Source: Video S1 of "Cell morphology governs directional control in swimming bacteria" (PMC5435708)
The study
The authors grow Escherichia coli (chemotactic strain AW405) with or without cephalexin, an antibiotic that blocks cell division so that cells elongate, film them swimming in a uniform liquid with no chemical gradient, and measure how they move.

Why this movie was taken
It is the example of the control culture, without cephalexin, two hours after the start of the experiment. Phase contrast, 10X objective, 33 °C, focal plane in mid-liquid at least 150 µm from any wall; no fluorescent marker. Single panel, about 250 µm across; scale bar 20 µm. Recordings were made at 30 frames per second; the playback speed of this file is not stated and no clock is printed. Software-drawn tracks are superimposed: blue, cells classed as not actively moving; red and yellow, cells classed as actively swimming, with red for segments scored as runs and yellow for segments scored as tumbles. Tracks shorter than 2 s were discarded.

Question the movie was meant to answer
How do untreated cells move in a uniform medium, and how does the software divide their paths?

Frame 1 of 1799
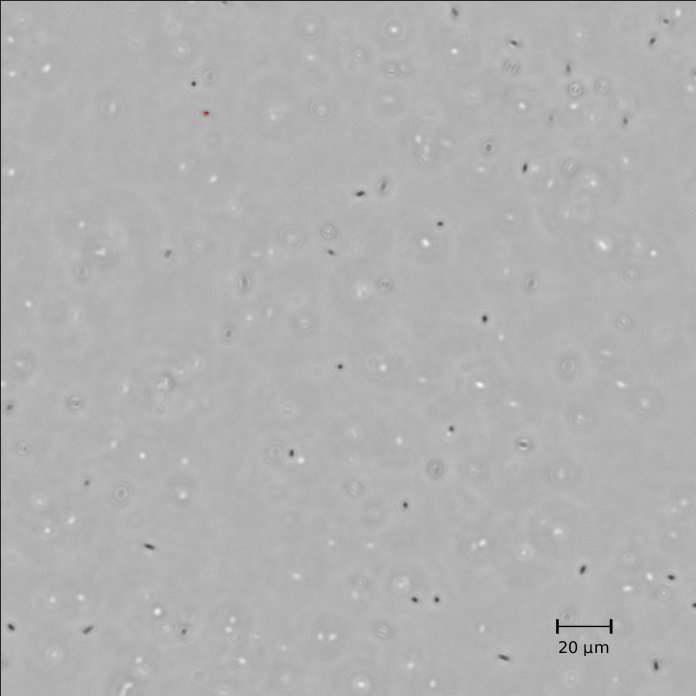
These are untreated *Escherichia coli* swimming in open liquid, far from any wall that would bend their paths. From other work, each cell carries several flagella, turned by rotary motors that run on the proton gradient across the inner membrane. When the motors spin counterclockwise the filaments bundle and push the cell along a run; when one or more switch to clockwise the bundle loosens and the cell tumbles, reorienting before the next run. Receptor clusters set the switching rate through CheA and phosphorylated CheY, which binds the motors and favours clockwise spin. With no gradient to bias run length, an adapted cell should alternate runs and tumbles at a steady baseline, a random walk. The wider study asks how this changes when cephalexin blocks septation and cells elongate; this culture is the normal-length reference.

Cells in the focal plane are short dark rods, a few micrometres long, with no filaments, as expected if division is proceeding. They point in many directions, and some look like dots, probably standing end-on. The pale and ringed bodies are probably cells above or below focus, so the population fills the depth. One cell already carries the first mark of a track scored as a run, but a single frame cannot show swimming.

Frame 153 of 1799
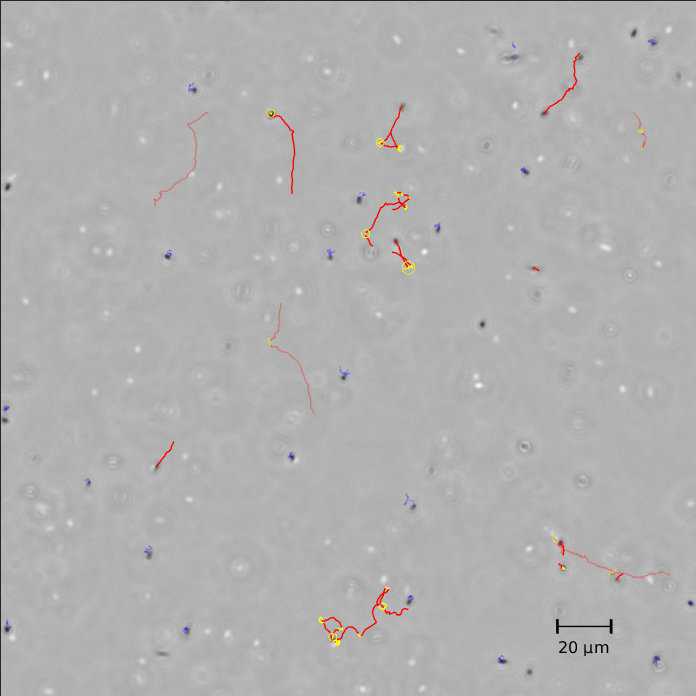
The swimming cells now alternate smooth propulsion with abrupt reorientation, as expected from counterclockwise bundles interrupted by clockwise switching. One central cell runs about 30 µm along a curve, slows at a point scored as a tumble, then leaves at roughly 70° to its old heading. Rotational Brownian motion probably bends the run; a loosened bundle probably makes the turn. Behaviour varies: a cell near the lower edge tumbles repeatedly and loops within about 30 µm, perhaps because its CheY-P level is higher. If each frame is one recorded frame, about 5 s have passed and the first tracked swimmer averaged some 20 µm/s, normal for *E. coli*. That cell also turned sharply within a path scored wholly as a run, so the scoring may miss some turns.

The cells classed as inactive only jiggle within a few micrometres, consistent with Brownian motion without working thrust, so bulk flow cannot explain the swimmers' paths. Fading tracks probably mark swimmers that left the focal depth.

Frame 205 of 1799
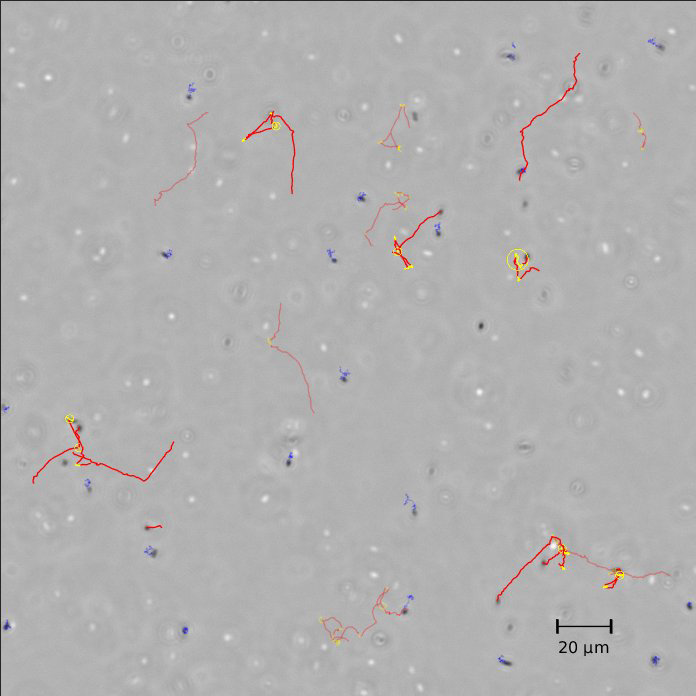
The swimmers keep up steady thrust between reorientations, and the size of those turns varies widely. One cell in the upper part of the field runs about 14 µm from the tumble seen earlier, tumbles, and comes back at roughly 160° to its heading. From other work, *E. coli* tumbles average nearer 70°, so this one was probably longer or involved more clockwise-turning filaments leaving the bundle. The central cell shuttles over a few micrometres through several tumbles, then runs about 20 µm. If playback is frame for frame, that is some 20–25 µm/s, so frequent tumbling does not mean weak motors. A neighbour tumbles repeatedly and stays within about 10 µm.

Two other swimmers turn by about 60–70° with no tumble scored, strengthening the suspicion that some turns are missed; brief or partial unbundling could cause them. At left, several tracks cross, so identities there are less certain.

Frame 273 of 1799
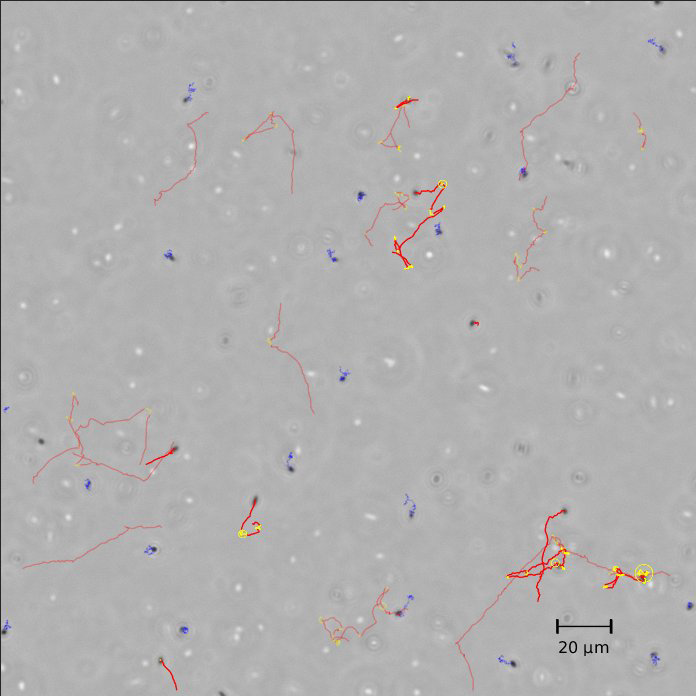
Individual swimmers now show that tumbling rate is not a fixed trait: the neighbour of the central cell, held within about 10 µm by repeated tumbles, works its way some 25 µm farther before its track ends. Slow fluctuations in CheY-P or in receptor methylation could cause such switches, but so could chance timing of tumbles. At the other extreme, a cell at lower left covers about 50 µm with no scored tumble, its motors probably all counterclockwise throughout; frame-for-frame playback would make that roughly 25 µm/s.

The central cell tumbles, runs about 10 µm, tumbles again and leaves at roughly 125° to its heading. A cell at left tumbles after a run and turns by about 110°, then regains full thrust, so its bundle probably re-forms quickly.

At lower right, a long-running swimmer turns about 60° before leaving the field, again with no tumble scored. The inactive cells still only jiggle.

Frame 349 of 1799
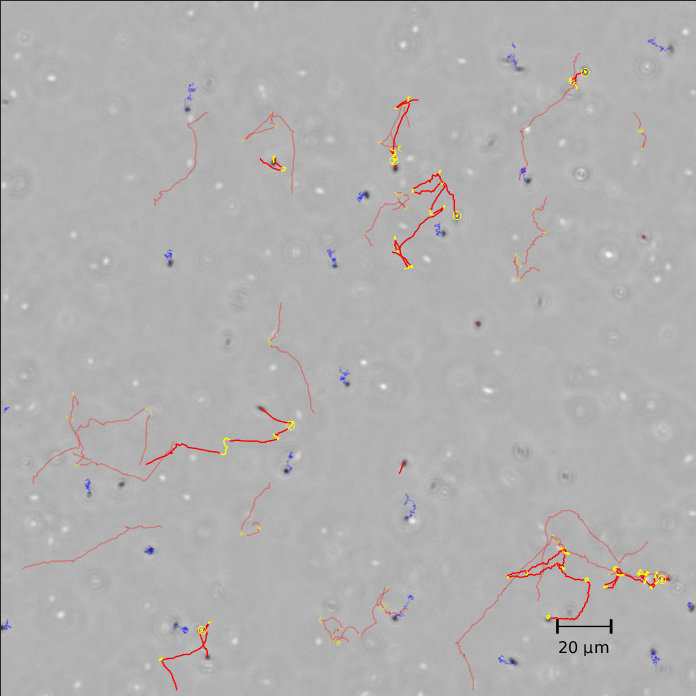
The motors switch independently of any cue, and one swimmer at left now shows how unpredictable the outcome is. It runs about 18 µm, tumbles while drifting about 5 µm sideways, and leaves on almost its old heading; two later tumbles turn it by about 40° and 110°. Tumbling therefore randomises direction without requiring a large turn. How far each turn goes probably depends on how many filaments leave the bundle and for how long. Between tumbles it regains full speed, about 20 µm/s if playback is frame for frame.

At lower right, one cell tumbles almost throughout and stays within about 10 µm, consistent with a persistently high clockwise bias, though an unstable bundle would look similar. Its neighbour runs and turns by roughly 75° with no tumble scored at the bend, so missed turns remain likely.

The lower-left swimmer blurs after its track ends, supporting departure from the focal depth. The inactive cells still only jiggle.

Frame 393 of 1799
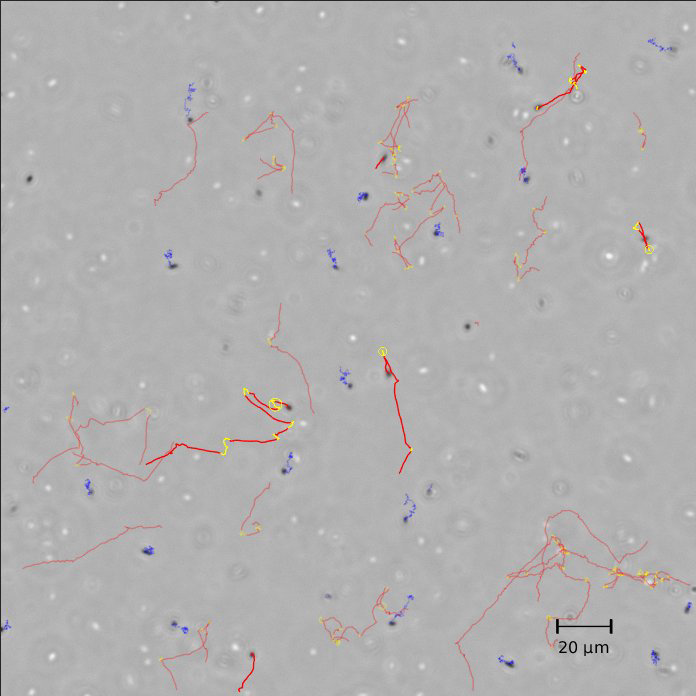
Near-reversals dominate this interval, and thrust returns soon after each one. The long-tracked swimmer at left tumbles, nearly retraces its path for about 12 µm, then tumbles again. A cell below the centre runs almost straight for nearly 40 µm, tumbles and turns back by about 170°. Such turns probably need several filaments out of the bundle, or a longer tumble. If playback is frame for frame, this second cell makes roughly 40 µm/s, well above the 20–25 µm/s seen earlier, so thrust also seems to vary between cells, perhaps through proton motive force or flagellar number.

The lower-right cell that tumbled almost throughout appears to run about 10 µm out of the field, which weakens my reading of a persistent clockwise bias. A tumbler at upper right likewise releases into a 20 µm run.

One upper swimmer blurs as its track ends; another blurs, then a sharp cell starts a new track nearby, so one bacterium may be counted twice.

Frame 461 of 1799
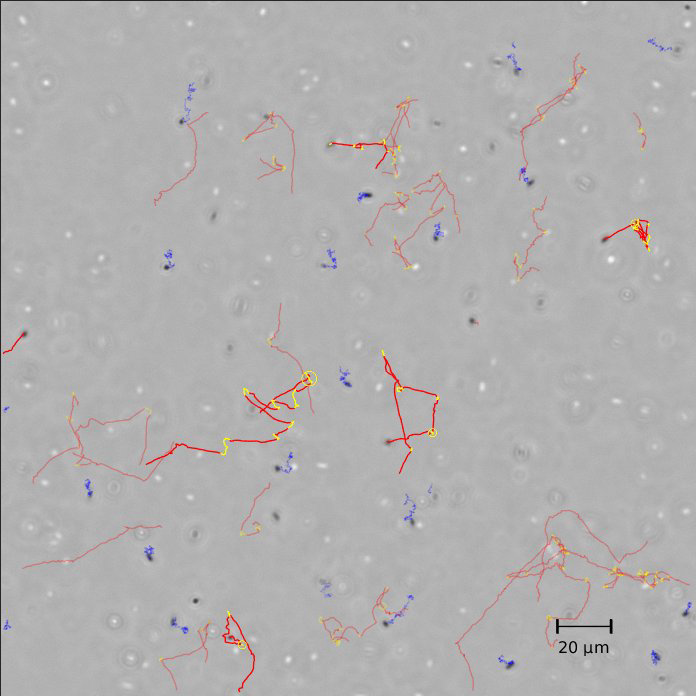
Tumbles, not the long runs between them, are confining the central swimmer here. It makes three tumbles that turn it by roughly 50°, 80° and 75°, close to the *E. coli* average of about 57–68° known from other work [PMC8291660]. The first turn is to its left and the next two to its right, yet they bring it back across its own path; chance explains this without any memory or cue. If playback is frame for frame, it still makes about 40 µm/s on the first leg, then some 20–30 µm/s on the next two, so speed also varies between runs of one cell, either because each bundle re-forms differently or because later legs tilt out of the focal plane.

An upper swimmer stalls at a tumble, then resumes on almost its old heading, which weakens my link between longer tumbles and larger turns. The long-tracked swimmer at left nearly reverses, runs about 20 µm, then blurs as its track stops, probably leaving the focal depth.

At right, a cell shuttling between tumbles within 10 µm breaks into a run of about 13 µm, probably as its motors happen to stay counterclockwise for longer.

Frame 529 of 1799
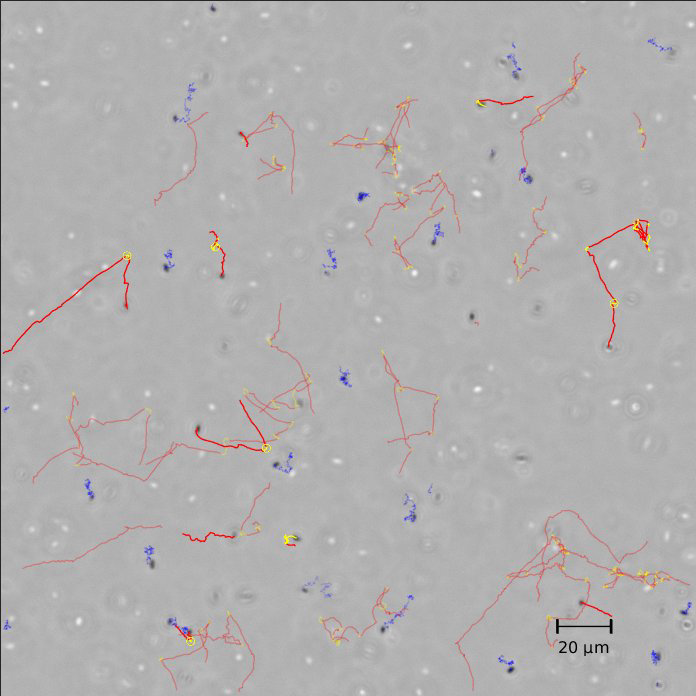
The swimmers keep switching at random, and the shuttling cell at right now escapes: two turns of roughly 90° and 35°, with runs of about 22 and 16 µm, carry it more than 40 µm from its cluster. Longer counterclockwise intervals fit, so its confinement was a phase rather than a fixed trait. At the left edge, another cell completes a straight run of nearly 60 µm, tumbles, turns by about 130° and regains thrust; frame-for-frame playback gives about 30 µm/s for the run.

One lower-left swimmer instead follows a wavy path, covering only about 19 µm at some 13 µm/s. Its bundle probably pushes off the cell's long axis, making the body wobble, although brief partial unbundling could look the same. To its right, a neighbour tumbles almost continuously within about 5 µm.

Near the old central-left tracks, a swimmer turns by about 120° at a tumble, then bends sharply at the end of its run with no tumble scored, another possible missed turn.

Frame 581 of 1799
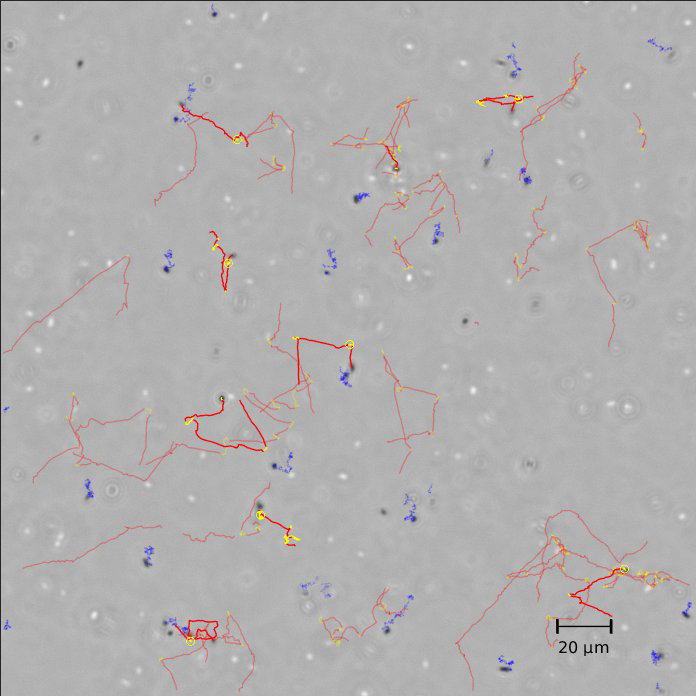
The motors keep switching at random, and another confined cell now breaks free: the bacterium tumbling almost continuously below the centre runs about 12 µm, then tumbles again, so that confinement too was a phase. If playback is frame for frame, it ran at roughly 20 µm/s, a sign that its bundle quickly regained full thrust.

A swimmer near the centre runs about 17 µm, tumbles, runs 19 µm and tumbles again, turning roughly 90° the same way each time. It makes some 30–35 µm/s, then slows sharply before the second turn, as expected if its bundle loosens. Two others, at left and upper right, nearly reverse and retrace their paths.

At lower left, one bacterium swims a box-like loop about 10 µm across with several near-right-angle corners, all scored as run. The same body makes the first corners before any other swimmer comes close, so these are real turns and not a swap between cells. Rotational diffusion is unlikely to bend a run so sharply and repeatedly; brief tumbles that the scoring missed are the probable cause. The inactive cells still only jiggle.

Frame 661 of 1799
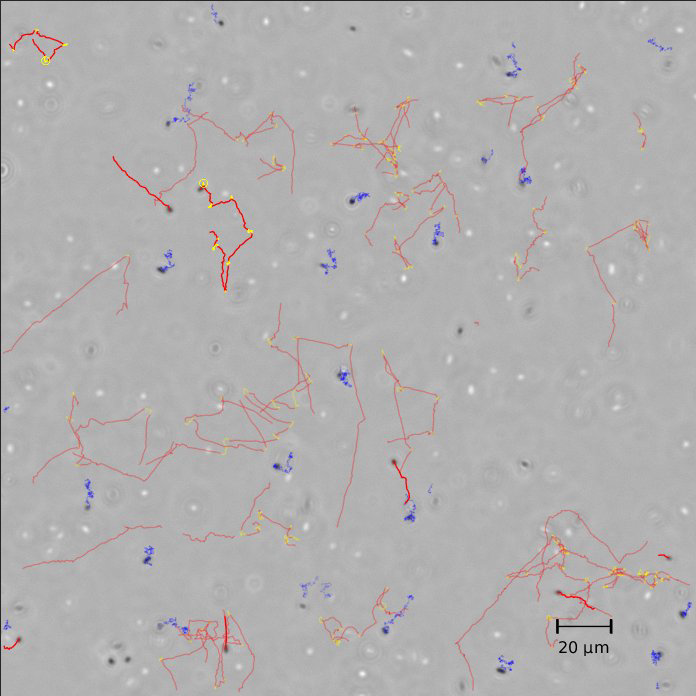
Long counterclockwise intervals and frequent switching still coexist. The central swimmer leaves its tumble on a run of nearly 70 µm, bending by about 25–30° midway. Frame-for-frame playback gives about 45 µm/s, high for *E. coli*. The speed is probably real: the inactive cells offer an independent clock, and at that playback they diffuse at about 0.4 µm²/s, roughly what a bacterium of this size should do in water at 33 °C. Meanwhile, the long-tracked swimmer at upper left breaks its path into runs of about 9–15 µm. It turns by roughly 65° and 85° one way, then 95° the other, as expected if each reorientation picks a side at random.

A newcomer in the upper-left corner nearly closes a triangle through two large turns at scored tumbles. The box-looping cell runs clear of its loop, tumbles and nearly retraces its path, so that confinement too was temporary. A new track starts where its path ends, possibly the same bacterium counted again.

Another track starts beside an inactive cell, which stays in place, so this is probably a passing swimmer rather than motors switching on.

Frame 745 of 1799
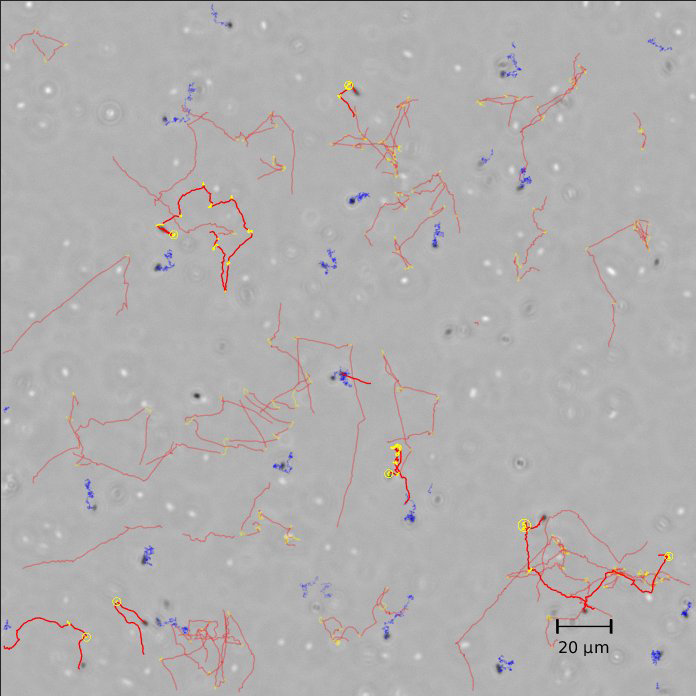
The motors keep breaking runs at irregular intervals. The swimmer that started beside an inactive cell runs briefly, then tumbles repeatedly within about 10 µm for roughly 2 s if playback is frame for frame. The inactive cell stays put, supporting my reading of a passing swimmer. The long-tracked swimmer at left pauses at a tumble, then leaves at about 125° to its heading, so thrust can take a moment to return.

At lower left, a newcomer turns by about 160° at a tumble and runs about 13 µm back, while its neighbour arcs smoothly through about 80° before any scored tumble. From other work, rotational diffusion typically bends a run by only about 30° in a second, so this arc may reflect a slightly off-axis bundle, though chance cannot be excluded.

At right, one cell turns by about 45° and 75° the same way, with a 17 µm run between. At upper left, another curves through some 50 µm, crossing the long-tracked swimmer's path without visible disturbance.

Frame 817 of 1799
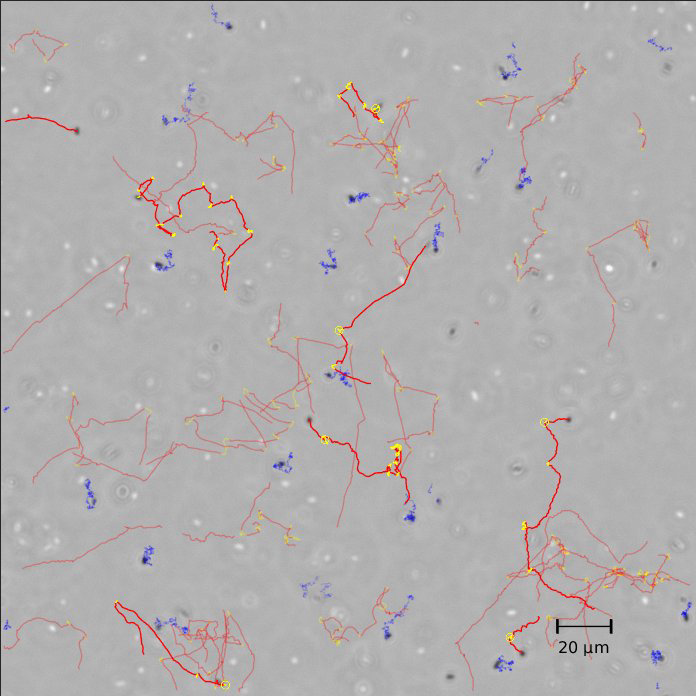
Tumbles keep ending in restored thrust, so close confinement again proves temporary. The swimmer held within about 10 µm below the centre runs roughly 28 µm, tumbles and continues. At about 20–25 µm/s for frame-for-frame playback, its repeated tumbling reflected motor switching, probably a spell of high clockwise bias, and not weak power. It also bends by some 65° with no tumble scored, perhaps another missed turn.

Near the centre, another swimmer reaches an inactive cell, turns by about 100° at a tumble, and leaves; both bodies are then visible separately. It runs and tumbles again, then covers more than 40 µm without a scored tumble. That the inactive cell stays behind makes bulk flow, again, an unlikely source of this motion.

The long-tracked swimmer at left tumbles twice within about 6 µm, turning by some 100° and then nearly reversing, while a newcomer above it arcs about 27 µm with no tumble. Such contrasts fit independent, random switching in each cell.

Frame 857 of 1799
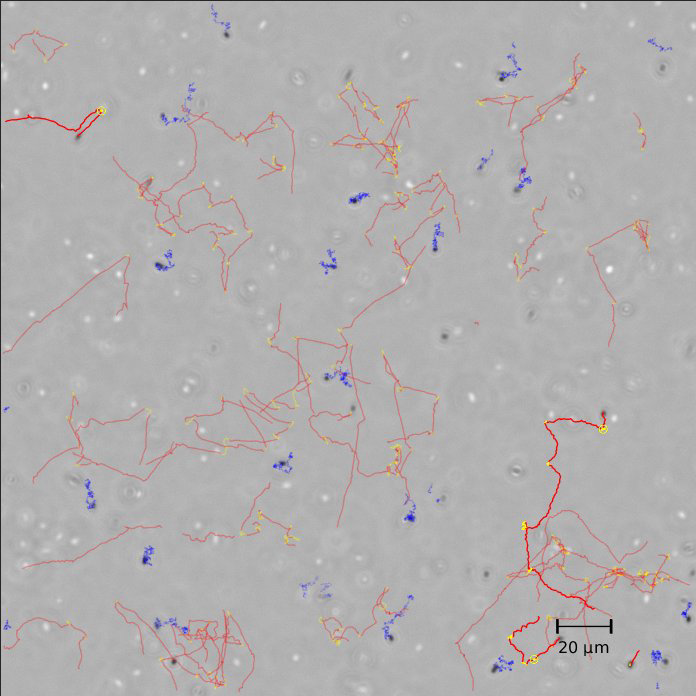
The swimmers are still switching at random, and reorientation now includes movement in depth. The long-tracked cell at left shifts only a few micrometres after its last tumble while steadily blurring, so it is probably swimming or drifting along the optical axis. Some pauses I read as slow recovery of thrust may therefore be runs seen nearly end-on.

The newcomer at upper left bends about 60° with no tumble scored, runs some 11 µm, tumbles and nearly retraces its path. If playback is frame for frame, it goes from about 17 to 28 µm/s, so its new bundle quickly delivers full thrust, although tilt out of the plane could also lower the first figure. At right, a swimmer stays put at a tumble for roughly 0.4 s, then turns by about 100°.

Below the centre, the cell that had escaped confinement swings through more than 100° with no tumble scored, probably another missed turn, then tumbles as its track ends.

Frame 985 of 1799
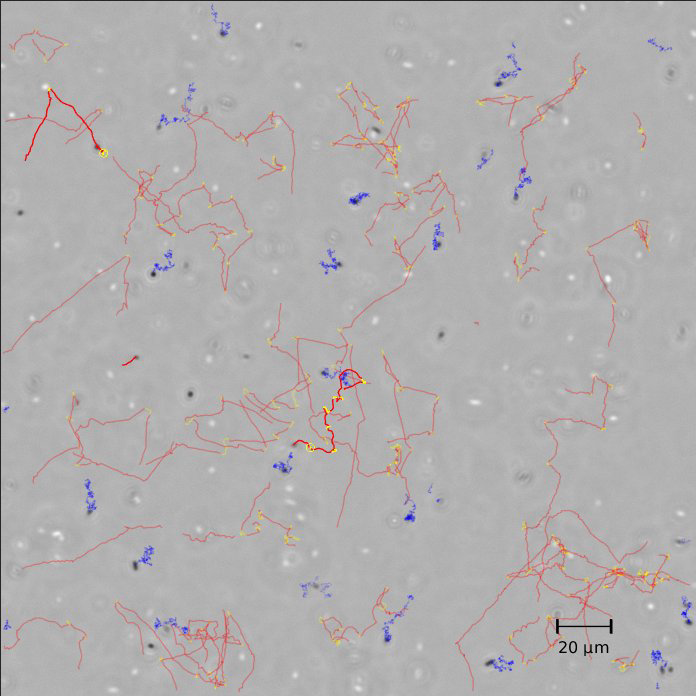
The swimmers keep switching independently, with turns at tumbles that are often near a right angle but differ in side. The right-hand cell turns by roughly 75–90° at each of three successive tumbles, twice one way and then the other, before its track ends. At upper left, a swimmer runs about 27 µm, tumbles, turns by about 120° and runs 30 µm. If playback is frame for frame, both runs are near 27 µm/s, so its re-formed bundle gives the same thrust, until it slows sharply at another tumble.

Near the centre, a swimmer arcs through about 100° around an inactive cell with no tumble scored, then breaks its path with repeated tumbles. The inactive cell stays put; a brief contact or flow interaction could bend that path, but so could a missed tumble.

A track starts where the long-tracked swimmer had blurred, perhaps the same bacterium returning to focus. It tumbles, then runs about 20 µm.

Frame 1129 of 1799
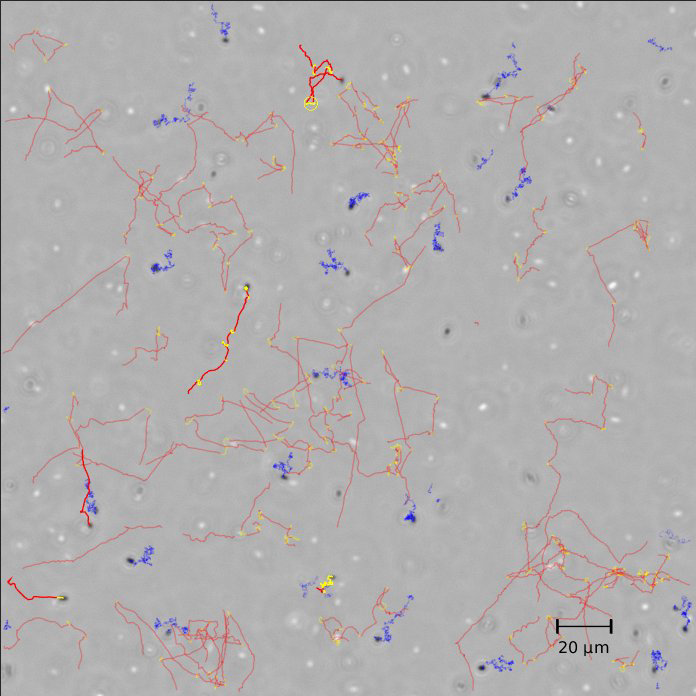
The swimmers' tumbles often cost speed without changing course. The bacterium left of the centre covers about 45 µm on a nearly constant heading through several scored tumbles. If playback is frame for frame, it makes some 15–20 µm/s between them and about 6–8 µm/s around them, as expected if its bundle only partly loosens. In contrast, a newcomer at the top of the field turns back repeatedly and stays within about 20 µm.

Near the lower centre, a cell that had been jiggling, partly out of focus, is now scored as active, almost entirely tumbling, yet stays within about 6 µm. Over one second its mean-square displacement is several times that of the inactive cells, so weak or ill-coordinated flagellar thrust is more likely than Brownian motion alone. Some earlier "continuous tumblers" may likewise have been weakly propelled, although those that broke into runs were clearly motile.

At lower left, a swimmer passes close beside an inactive cell, which stays put. Near the centre, a swimmer reaches another inactive cell, moves away while blurring as its track ends, and leaves the inactive cell in place, so brief contact did not hold it.

